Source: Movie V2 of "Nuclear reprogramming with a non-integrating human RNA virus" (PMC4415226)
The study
The authors test a one-cycle measles virus (MV) vector carrying OCT4, used with three lentiviral vectors (SOX2, KLF4, cMYC), as a tool for reprogramming human neonatal foreskin fibroblasts (BJ cells) into induced pluripotent stem cells (iPSCs). They then examine the properties of the resulting clones, with a clone made using four lentiviral vectors as the control.

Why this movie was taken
It is part of the guided differentiation test. MV(OCT4)-derived iPSCs were plated on Matrigel-coated chamber slides, grown to confluency and put through a commercial step-wise cardiomyocyte differentiation kit; the cultures were examined at about 10 days. A companion movie shows lentiviral-derived cells. This is a single greyscale transmitted-light view of living cells, with no fluorescent marker displayed, taken on a Zeiss Axiovert 200 M microscope. Which MV clone was filmed, the frame interval, the total duration and the scale are not stated, and no clock or scale bar is visible in the first and last frames.

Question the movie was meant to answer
How do MV(OCT4)-derived iPSCs look and behave after the cardiac differentiation protocol, and is there any movement in the culture, and if so where and with what pattern over time?

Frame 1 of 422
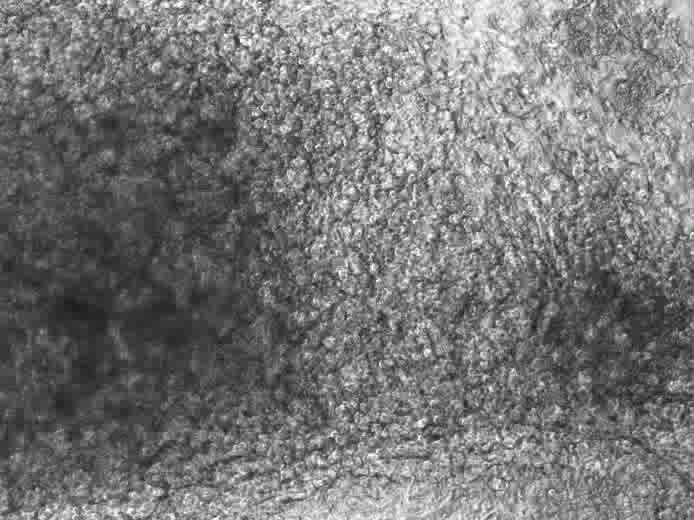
The culture is a dense, multilayered tissue grown from reprogrammed fibroblasts: iPSCs made with measles-delivered OCT4 plus lentiviral SOX2, KLF4 and cMYC, grown to confluency and then taken through a cardiac differentiation protocol. Such protocols generally steer pluripotent cells through mesoderm to cardiac progenitors, and usually leave a mixture of cardiomyocytes, stromal cells and other lineages. In working cardiomyocytes, each action potential admits calcium, which releases more from the sarcoplasmic reticulum and makes sarcomeres shorten; gap junctions spread excitation, so a coupled patch twitches together and tugs its neighbours. Immature cardiomyocytes often pace themselves, and the movie tests whether any of this tissue does.

At this moment the cells are tightly packed, with small rounded, refractile profiles covering most of the sheet and almost no open substrate. Two dense regions, one broad and one smaller, transmit little light and are probably where cells have piled into thick mounds. Between the smaller mound and the thinner, brighter tissue, cells or matrix fibres align in strands converging on the mound, which suggests tension but could simply reflect how the cells grew. Without a marker, shape cannot identify cardiomyocytes, and one still frame cannot show contraction; rhythmic, repeated displacement would be the telling evidence.

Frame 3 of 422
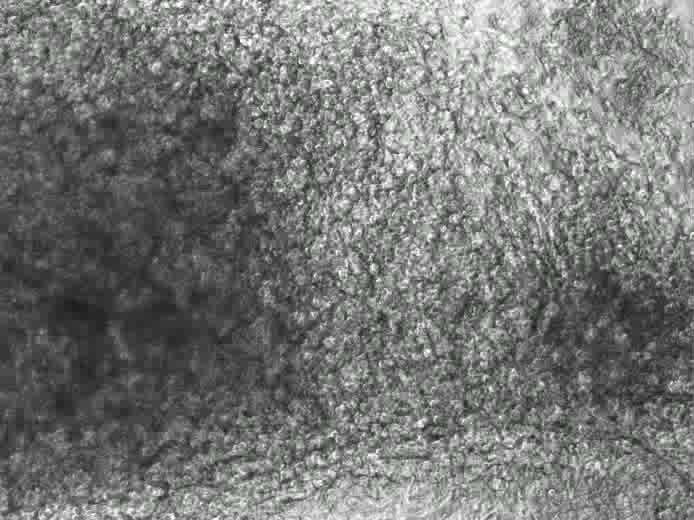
The tissue stays essentially still over these three frames, so no contraction can be read from this interval. Individual rounded cells keep their positions and neighbours, both dense mounds keep their outlines, and the strands running into the smaller mound neither shorten nor swing clearly. The fine texture between the mounds and along those strands varies slightly, but no group of cells moves together in one direction, and compression could account for differences this small.

This stillness does not argue against cardiomyocytes being present. Self-pacing heart cells rest between beats while their membrane drifts back toward threshold and calcium is pumped back into the sarcoplasmic reticulum, so a pause of this kind could simply be the relaxed phase. Equally, this patch may contain no beating cells. With the frame interval unknown, the interval serves mainly as a resting reference for judging any later pull.

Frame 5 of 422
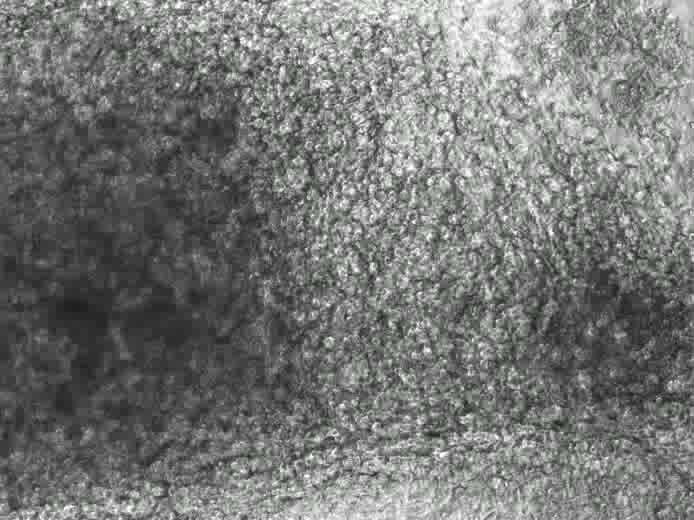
The tissue contracts abruptly toward the strands beside the smaller mound, after barely changing one frame earlier. The thinner, brighter tissue is drawn toward the smaller mound by roughly a quarter of a round cell's width, while the mound itself moves the opposite way, toward the strands, by about half as much. The forked strands lie where the two movements meet. They hardly travel but are squeezed along their length, so the fork gives way to one dominant line and the neighbouring rounded cells look rearranged. Tissue at the culture's outer margins moves in the same step, while the larger mound's core barely shifts.

Opposite sides closing on one zone within a single frame suits sarcomeres shortening in an electrically coupled patch, with passive neighbours dragged along. Stage movement would carry everything one way, and crawling cells would not converge in concert so fast unless the frames are far apart. The convergence makes the strand zone the likeliest site of shortening, though which cells pull is a guess. A return to the resting arrangement and a repeat would be needed to call it a beat.

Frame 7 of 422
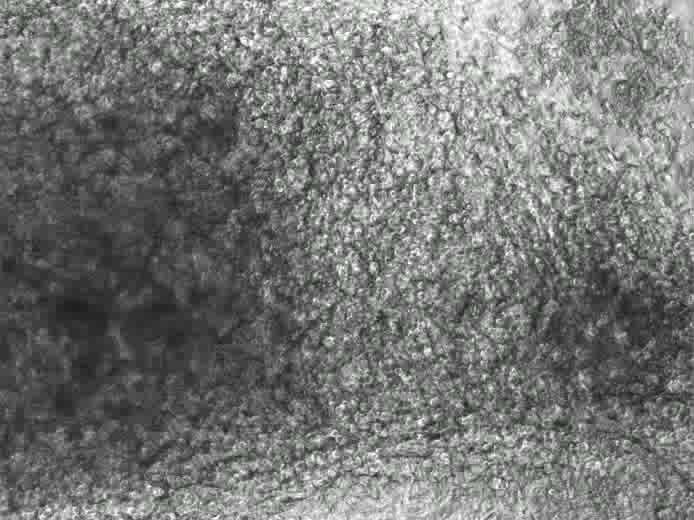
The tissue reaches the height of its pull at frame 6 and is already letting go by frame 7. Near the strands the thinner tissue has given back about two-fifths of its travel and the smaller mound about a quarter, so the fork still looks broken into short streaks. At the culture's outer margins most of the travel has been undone. If sarcomeres are responsible, calcium is returning to the sarcoplasmic reticulum, cross-bridges are releasing, and stretched matrix and neighbouring cells are recoiling; the movie reports only the movement, so that remains a guess.

The tissue around the strands thus stays shortened slightly longer than the margins. The margins might be passive and recoil early, or their own muscle might relax sooner. Cells between the mounds keep nearly the same positions because they lie far from the tissue that moves most, so their stillness does not argue against a contraction. The pull has been brief and is reversing, as expected of a twitch rather than of crawling or lasting rearrangement.

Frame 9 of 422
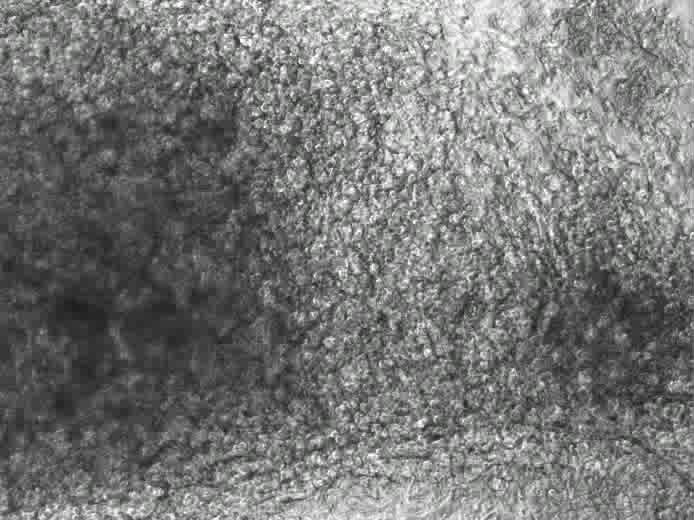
The tissue recoils fully and then rests, completing one twitch. By frame 8 the thinner tissue has moved back away from the smaller mound and the mound has settled back the other way; both are at their starting positions and stay there through frame 9. The strands, no longer squeezed between them, regain their forked pair in that single step, and the rounded cells beside them look better defined again.

This there-and-back sequence, displaced for about three frames, fits contraction better than crawling or lasting rearrangement. If cardiomyocytes are responsible, calcium has probably been cleared from their cytosol, the sarcomeres have let go, and elastic matrix and passive neighbours have restored the shape. The movement is real sideways travel in opposing directions, which a brief loss of focus or a bump of the stage would not give, although some tilt or vertical motion could accompany it. One cycle shows no rhythm; recurrence of the same sequence would.

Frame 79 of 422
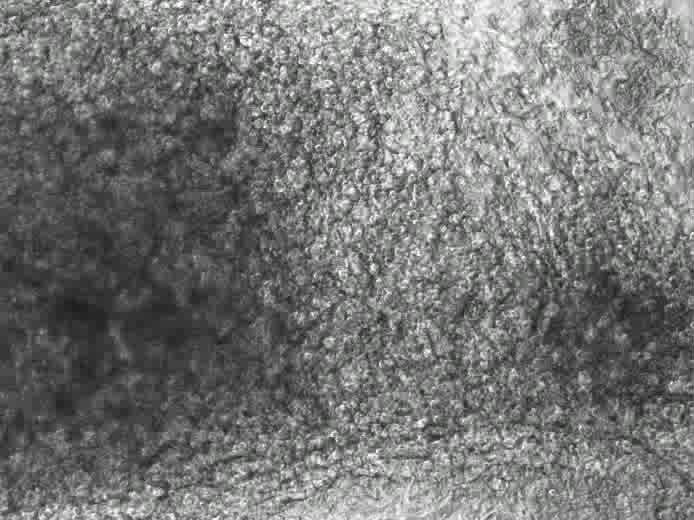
The tissue beats rhythmically: nine more twitches have passed since frame 9, one about every seven to eight frames, which makes spontaneous beating by cardiomyocytes the leading explanation. Each repeats the first. Thinner tissue is drawn toward the smaller mound by about a third of a round cell's width, the mound moves back toward it by about half as much, and the strands between them are squeezed. In the latest twitch the pull starts at frame 73, peaks at 74 and 75, is mostly undone at 76 and is over by 77.

At rest, the tissue matches frame 9: cells keep their neighbours, and both mounds and the fork are in place. The pull is therefore elastic and leaves no visible remodelling, as expected if calcium rises and falls in a self-pacing, coupled patch while passive cells are dragged and recoil. The largest travel is in the thinner tissue just beyond the strands, and the strongest shortening is along the strands themselves, though that does not locate the pacemaker. The unknown frame interval rules out a beat rate in real time, and motion alone does not prove cell identity.

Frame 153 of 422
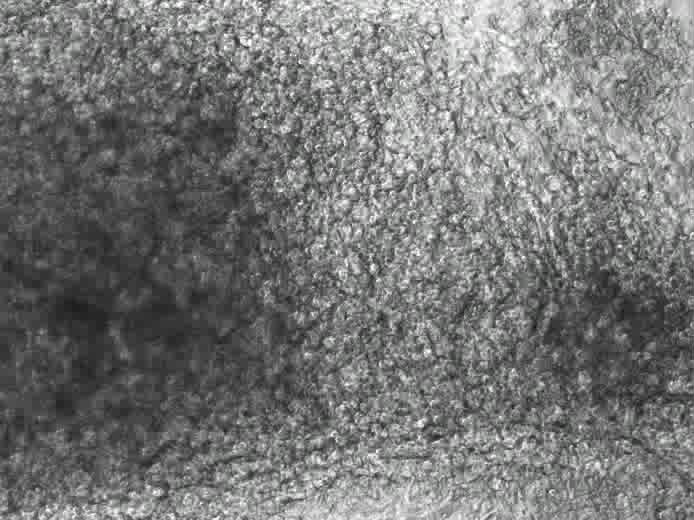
The tissue keeps beating and still returns to the same resting shape, so the driver has neither run down nor remodelled the culture. Nine more twitches occur, mostly seven and a half to eight and a half frames apart, but two rests, before the twitches that start near frames 90 and 115, run one to two frames longer. The twitches on either side last as long as usual, so the added time is rest: if muscle drives this, the pacemaker probably reached threshold late while contraction itself was unaffected. Repeated or unevenly timed frames could look the same.

At rest, the forked strands, neighbouring rounded cells and both mounds match frame 79. In the latest twitch the fork is squeezed within one step at frame 147, stays distorted through 149 and is back by 150. Both pull and recoil thus take only a step or so, too few frames to compare their speeds. Repetition with the same form and place suggests one stable pacemaking source and a fixed coupled patch, though which cells these are remains a guess. The larger mound's core stays nearly still, perhaps passive or too thick to reveal motion.

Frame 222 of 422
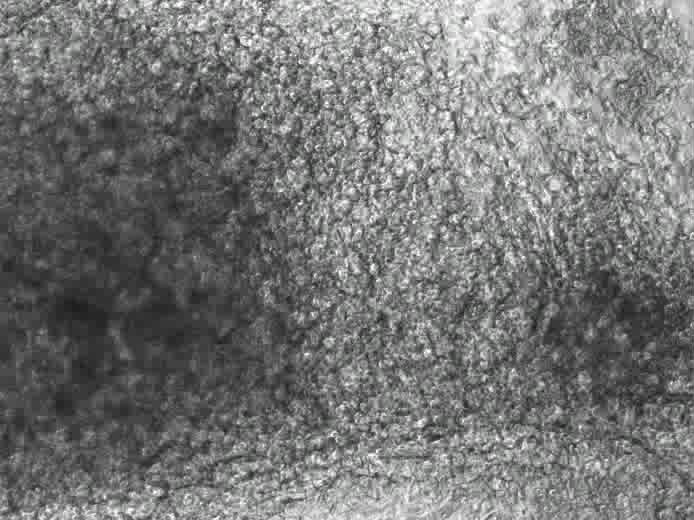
The beating patch keeps its cycle without visible wear: nine more twitches pass at nearly even spacing, about eight frames, and at rest the fork, the round cell beside it and both mounds match frame 153. In the latest cycle the tissue rests for several frames, is almost fully pulled in by frame 218, peaks at 219 with the fork blurred and the round cell indistinct, is about half recovered at 220 and back at rest by 221. Unchanged resting shape argues against lasting contracture, and probably means that calcium entering at each beat is matched by export and re-uptake, with ATP still sufficient for pumps and cross-bridge detachment.

The tissue is displaced for about a third of each cycle and rests for most of the remainder, which suits self-pacing cardiomyocytes that drift slowly to threshold. The thinner tissue and the smaller mound still close on the strands from opposite sides, and the strands and the tissue bordering the mound still shorten most. The larger mound's core moves only slightly, much less than the smaller mound.

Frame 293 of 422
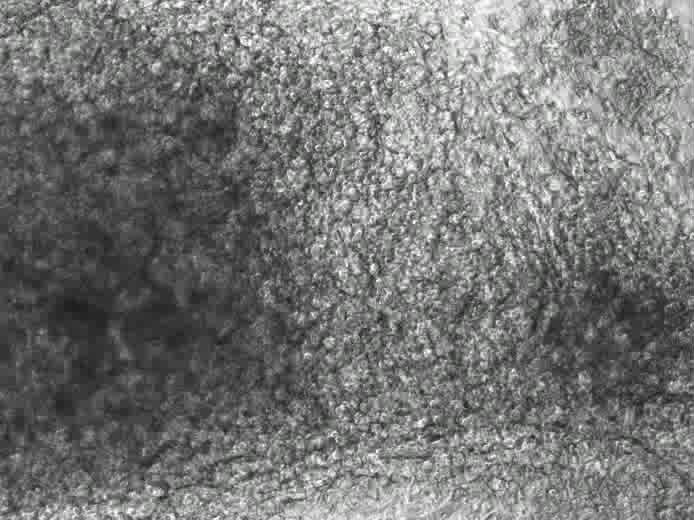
The beating patch keeps both its resting shape and the form of its twitch through nine more cycles, so its excitation and contraction machinery shows no visible decline. At rest, the fork, the round cell beside it and both mounds match frame 222. In the latest cycle the tissue is quiet through frame 287, is already well drawn in at 288, is fully pulled at 289 with the fork and round cell indistinct, is still so at 290, and has largely recovered by 291.

The twitch at frames 218 to 221 had almost the same length. A stable duration suggests that action potentials still trigger similar calcium release, and that re-uptake and cross-bridge detachment have not slowed noticeably, although changes shorter than one frame would be missed. The squeezed strands take slightly different forms from cycle to cycle, probably because each frame catches a slightly different moment of the pull. The thinner tissue and the smaller mound still move toward each other across the strands, as a shortening zone between them would require.

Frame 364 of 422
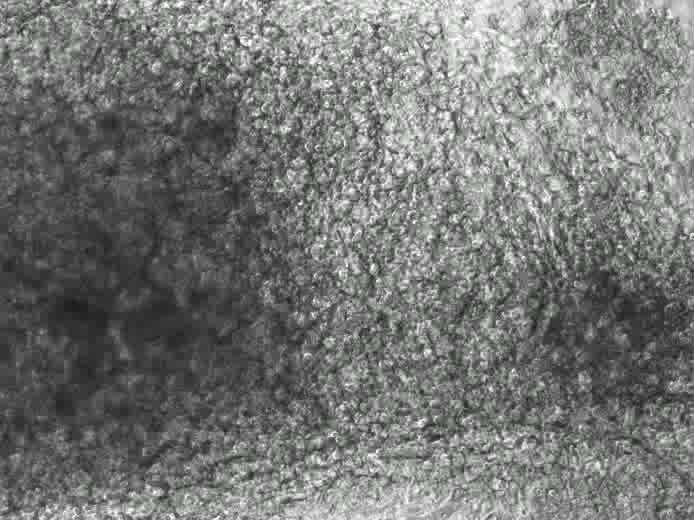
The beating patch still relaxes to the same resting shape, with the fork, the round cell and both mounds matching frame 293, so nine more cycles have left no visible creep or contracture. In the latest twitch the tissue rests through frame 358, and at 359 it is already drawn in by more than half as the strands are squeezed and the round cell fades. Distortion is strongest at 360 and 361, the fork re-forms at 362, and the tissue is quiet again by 363. This matches the earlier twitch length within about one frame.

Near the peak, the tissue around the strands also darkens by about four percent, while the smaller mound's core and the thinner tissue beyond hardly change. Muscle cells keep nearly constant volume, so tissue that shortens should bulge; thickening or tilting there could scatter more light. That is a guess, as local defocus could look similar. Stage vibration does not explain the movement, because the thinner tissue and the smaller mound travel in opposite directions while the larger mound's core stays almost put.

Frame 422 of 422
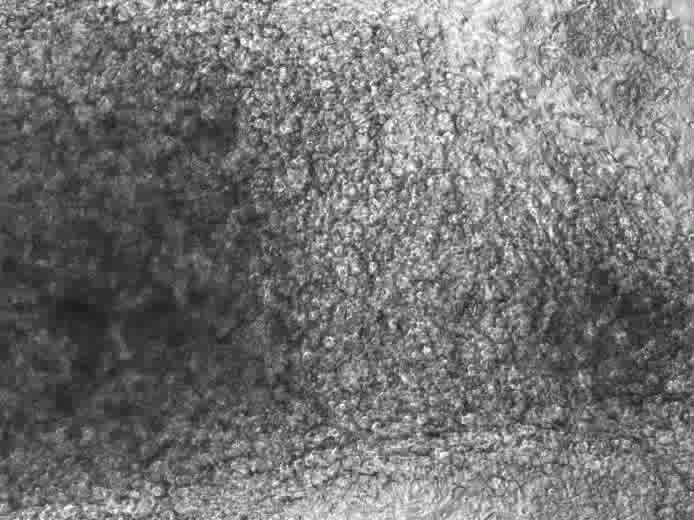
The beating patch fires again as the movie ends, so its pacemaking persists to the last frame, which catches the tissue contracted rather than at rest. Seven complete twitches have passed since frame 364. In the last of these the tissue starts to draw in at 413, is fully contracted at 414 and 415, is about half relaxed at 416 as the fork re-forms, and rests from 417 to 420. At 421 it is pulled in again within one step, and at 422 it is as far displaced as at 414 and 415. One cycle spans roughly eight frames, with the tissue displaced for about a third of it, and the travel of the tissue is about the same as in the first twitches.

Recurrence in the same place, with thinner tissue and the smaller mound closing on the strands from opposite sides, best fits self-pacing, coupled cardiomyocytes pulling on elastic neighbours. Tissue at the larger mound's outer margin and in the bright tissue along the culture's edge moves with each twitch too, so the beat spans the whole field. The movie thus supports functional cardiac differentiation of these iPSCs. Beat rate in real time, the share of cardiomyocytes, their subtype and the pacemaker's position remain unknown; calcium imaging and sarcomere staining would test them.

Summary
The iPSC-derived tissue behaves as an elastic sheet pulled repeatedly by a self-pacing contractile source, most likely coupled cardiomyocytes. With each twitch the thinner tissue is drawn toward the smaller mound by about a third of a round cell's width, while the mound moves the opposite way by about half as much. The strands between them shorten by a few percent along their length. The first twitch starts at frame 5, peaks at 6 and is over by 8. The same twitch recurs around frames 218–221, 288–291 and 359–362, and another begins at 421. There are 53 complete twitches, one roughly every eight frames, from start to end without fading. The tissue is displaced for about a third of each cycle.

In cardiomyocytes generally, membrane depolarisation reaches threshold, calcium enters and releases stored calcium, and sarcomeres shorten; calcium re-uptake then lets them relax. That cycle would explain the brief pull and full recoil, although calcium and sarcomeres are not visible here. Resting cells keep their neighbours from frame 1 through 79 and 293, so the twitches leave no visible remodelling.

Movement is not limited to the smaller mound's surroundings. Tissue at the larger mound's outer margin and in the bright tissue along the culture's edge travels toward the mounds with every twitch, by up to about a fifth of a round cell's width. The larger mound's core barely moves.

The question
The movie answers the question partly. It clearly shows movement: MV(OCT4)-derived cells form a dense, mounded tissue that moves rhythmically and returns to one resting shape. Frames 5–8 show one full cycle, 218–221, 288–291 and 359–363 show recurrence, and the rhythm persists across all 422 frames. The largest travel is in the thinner tissue facing the smaller mound, the smaller mound's core moves with it in the opposite direction, and the larger mound's core moves least.

Spontaneous cardiomyocyte beating is the best explanation. The companion movie of lentiviral-derived cells also beats regularly, about once every twelve frames. Its slower rhythm per frame cannot be compared without frame intervals, so equivalence is not established. Nor does the movie establish cell identity, the fraction of cardiomyocytes or beats per minute. One field of one unspecified clone cannot show how reliably these iPSCs differentiate.

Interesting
1. Tissue at opposite sides of the field pulses at the same rate, and regions that move clearly start within about half a frame of one another. The outer margins recoil about a third of a frame before the tissue beside the strands. Gap junctions could synchronise several contractile areas, or one area could drag passive tissue. In other iPSC-cardiomyocyte sheets, contraction began at several sites even though excitation spread from one (PMC7511828), so motion alone cannot map the excitation. I am sure of the wide extent, but unsure of the cause. Faster calcium or voltage imaging, with a myosin inhibitor such as blebbistatin to stop movement, would separate excitation from passive pull.

2. Beat spacing is nearly constant, mostly between seven and eight and a half frames, but the intervals that end near frames 90 and 115 last nine to ten. The added time falls in the rest, not in the twitch. This could be natural pacemaker variability; repeated frames or uneven sampling are equally possible, so confidence is low. Dropped frames would shorten an interval, so they do not explain it. Timestamped high-speed recording or a multielectrode array would test it, followed by blocking the pacemaker current with ivabradine.

3. Strands converge on the smaller mound and shorten with each twitch, while the thinner tissue beyond the largest movement is stretched. Shortening favours aligned muscle over matrix being pulled taut, but passive strands squeezed by neighbouring muscle would look alike. I am sure they deform, but not what they are. Staining for troponin T, α-actinin and collagen, then laser-cutting a strand and measuring recoil, would distinguish these.

